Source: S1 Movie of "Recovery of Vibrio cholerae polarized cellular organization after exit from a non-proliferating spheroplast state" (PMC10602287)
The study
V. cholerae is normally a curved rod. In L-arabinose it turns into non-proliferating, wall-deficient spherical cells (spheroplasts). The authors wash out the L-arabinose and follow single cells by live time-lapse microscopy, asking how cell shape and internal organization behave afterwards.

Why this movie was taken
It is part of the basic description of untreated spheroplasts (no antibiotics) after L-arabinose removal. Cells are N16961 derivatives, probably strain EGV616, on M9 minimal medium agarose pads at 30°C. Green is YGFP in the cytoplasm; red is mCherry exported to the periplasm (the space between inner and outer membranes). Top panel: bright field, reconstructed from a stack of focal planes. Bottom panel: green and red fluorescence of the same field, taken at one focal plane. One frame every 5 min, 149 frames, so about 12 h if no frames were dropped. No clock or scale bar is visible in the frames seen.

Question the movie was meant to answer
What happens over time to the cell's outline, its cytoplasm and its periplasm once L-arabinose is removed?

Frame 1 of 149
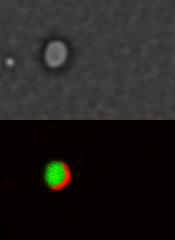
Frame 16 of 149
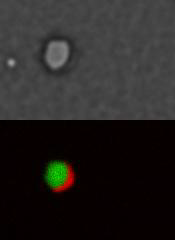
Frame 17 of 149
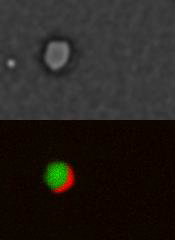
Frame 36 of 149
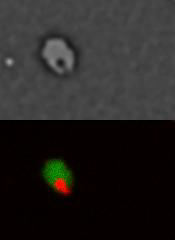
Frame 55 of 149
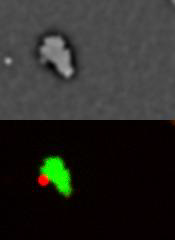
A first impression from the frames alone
Cytoplasm engulfs the pooled periplasm with two advancing horns. Seen: two sharp horns start at the edges of the mCherry crescent, creep past the pool and nearly meet around a dark cavity by frame 36, which then closes. This resembles forespore engulfment in Bacillus, where wall synthesis and membrane adhesion help one membrane migrate along another. Inference: re-tethering of inner membrane and new wall to the outer membrane may advance like a zipper and expel the trapped fluid. Simple cytoplasmic expansion inside a fixed outer membrane could look the same. The notes report the pocket also in an A22-treated spheroplast, so MreB-directed growth is probably not needed.

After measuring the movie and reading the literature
Recovering cholera spheroplast wraps around its swollen periplasm
As a wall-less cholera cell starts to recover, its cytoplasm grows two arms around a pool of fluid lying between its two membranes, and the fluid later appears as a vesicle on the flank; the source paper already reports this in this very cell, calls it periplasmic engulfment, and reports that it fails when class A wall-building enzymes are inhibited.

No test here can show what pulls the cytoplasm forward: there is no D-amino-acid pulse, outer-membrane label or tether mutant. The shape change itself is real. In the main cell, corners appear at the edges of the periplasmic crescent by frames 20-22, become horns at 26-32 and meet at about 37. Solidity drops from 0.96 to 0.82 and recovers to 0.94 while the body grows from 514 to 679 px. Drift is about 3 px and no frame repeats. The pool is not simply expelled at closure: mCherry first returns to a crescent under the tip at 39-43, fades, and gathers in a bleb at 55.

Wrapping is seen in 5 of 6 cells, one per movie: untreated S1 and S2, PBP1a-sfGFP, A22 and mecillinam. A closed ring was measured in only three of these. The single cefsulodin cell makes corners and a flat face but does not wrap. So the first reader's guess that MreB-directed growth is not required holds in 2 of 2 Rod-inhibited cells; the paper adds that the step is slower.

During engulfment the outer outline is nearly steady (708 to 690 px, frames 24-37) while the body gains a fifth. Expansion alone is a poor account: the cefsulodin cell doubles without wrapping, and the A22 and mecillinam cells wrap with little net gain. Both comparisons are imperfect, because the cefsulodin envelope balloons and thresholds vary with brightness. Solidity also falls in the cefsulodin cell, from dark interior spots, so that negative rests on the frames themselves.

The best reading is that class A PBP activity is needed on the pool-facing side. In one partly saturated cell PBP1a-sfGFP there is about twice the far side, spread over the whole face; one horn corner equals the middle and the other is lower. This weakens a tip-driven zipper without excluding it, and shows a synthase rather than new wall.

The finding is already in the source paper. Fig 1A is this same cell; the text names periplasmic engulfment, begins 93.5% of 820 reversions with the bulge, and reports the cefsulodin, A22 and mecillinam results and PBP1a and FtsK localization. The starting geometry was described earlier in antibiotic-made spheres, and wall-driven engulfment is known in Bacillus. Figs 4-6, S1 Fig and S1 Table were not opened. What is left is a small unplotted measurement and an untested tether idea, so interest is low.

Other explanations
(1) Simple cytoplasmic expansion in a fixed outer membrane, about 10% as full account. FOR: steady outline with growing body in the main cell (708 to 690 px while 525 to 635); S2 similar (outline 720 to 706, body 632 to 737, frames 31-43). AGAINST: the cefsulodin cell doubles without wrapping, though its envelope yields; and wrapping occurs with little or no net area gain in the A22 cell (629 to 665 px, frames 44-80) and mecillinam cell (455 to 460, frames 44-74), with a relative threshold and large brightness changes. (2) Re-tethering zipper at the horn tips, about 15%, may act alongside: contact corners advance; no tip-specific PBP1a in 1 cell; FtsK at the leading edge is reported (Fig 3C) but its role is untested; tethers untested. (3) MreB/Rod as required driver, under 5%: 2 of 2 inhibited cells wrap. Rod activity may assist, since the paper reports slowing. (4) Imaging artefact, under 3%: both channels agree and it repeats.

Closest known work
Nearest: PMC10602287, the source (opened): same cell, same process, aPBP requirement, PBP1a and FtsK at the edge; lacks D-amino-acid pulse, tether mutants or zipper model. PMC4401780 (opened): antibiotic-made V. cholerae spheres with condensed periplasm pushing the cytoplasm aside in a mostly circular outer membrane; same geometry, engulfment not described in passages read. PMC5158138 (opened): B. subtilis forespore engulfment with PBPs at the leading edge; different organism and compartments. PMC4214620 (listing only): wall-free zipper engulfment. The source's reference 49, cited for aPBP-dependent recovery of antibiotic-made V. cholerae spheres, was not identified or opened. Left as new: only an unplotted measurement (steady outline; whole-face PBP1a) and an untested tether idea.

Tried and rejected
Tip-specific synthase: not found in S13, n = 1. Drift, repeats, saturation and background steps checked. Lasting internalisation of the pool in S1: not supported, red returns to the margin at 39-43. Solidity as a stand-alone detector: rejected, it also falls in the cefsulodin cell. Hole measure: only frame 37 in the main cell and none in mecillinam while wrapped, so it misses closures seen by eye. First script failed on an import.

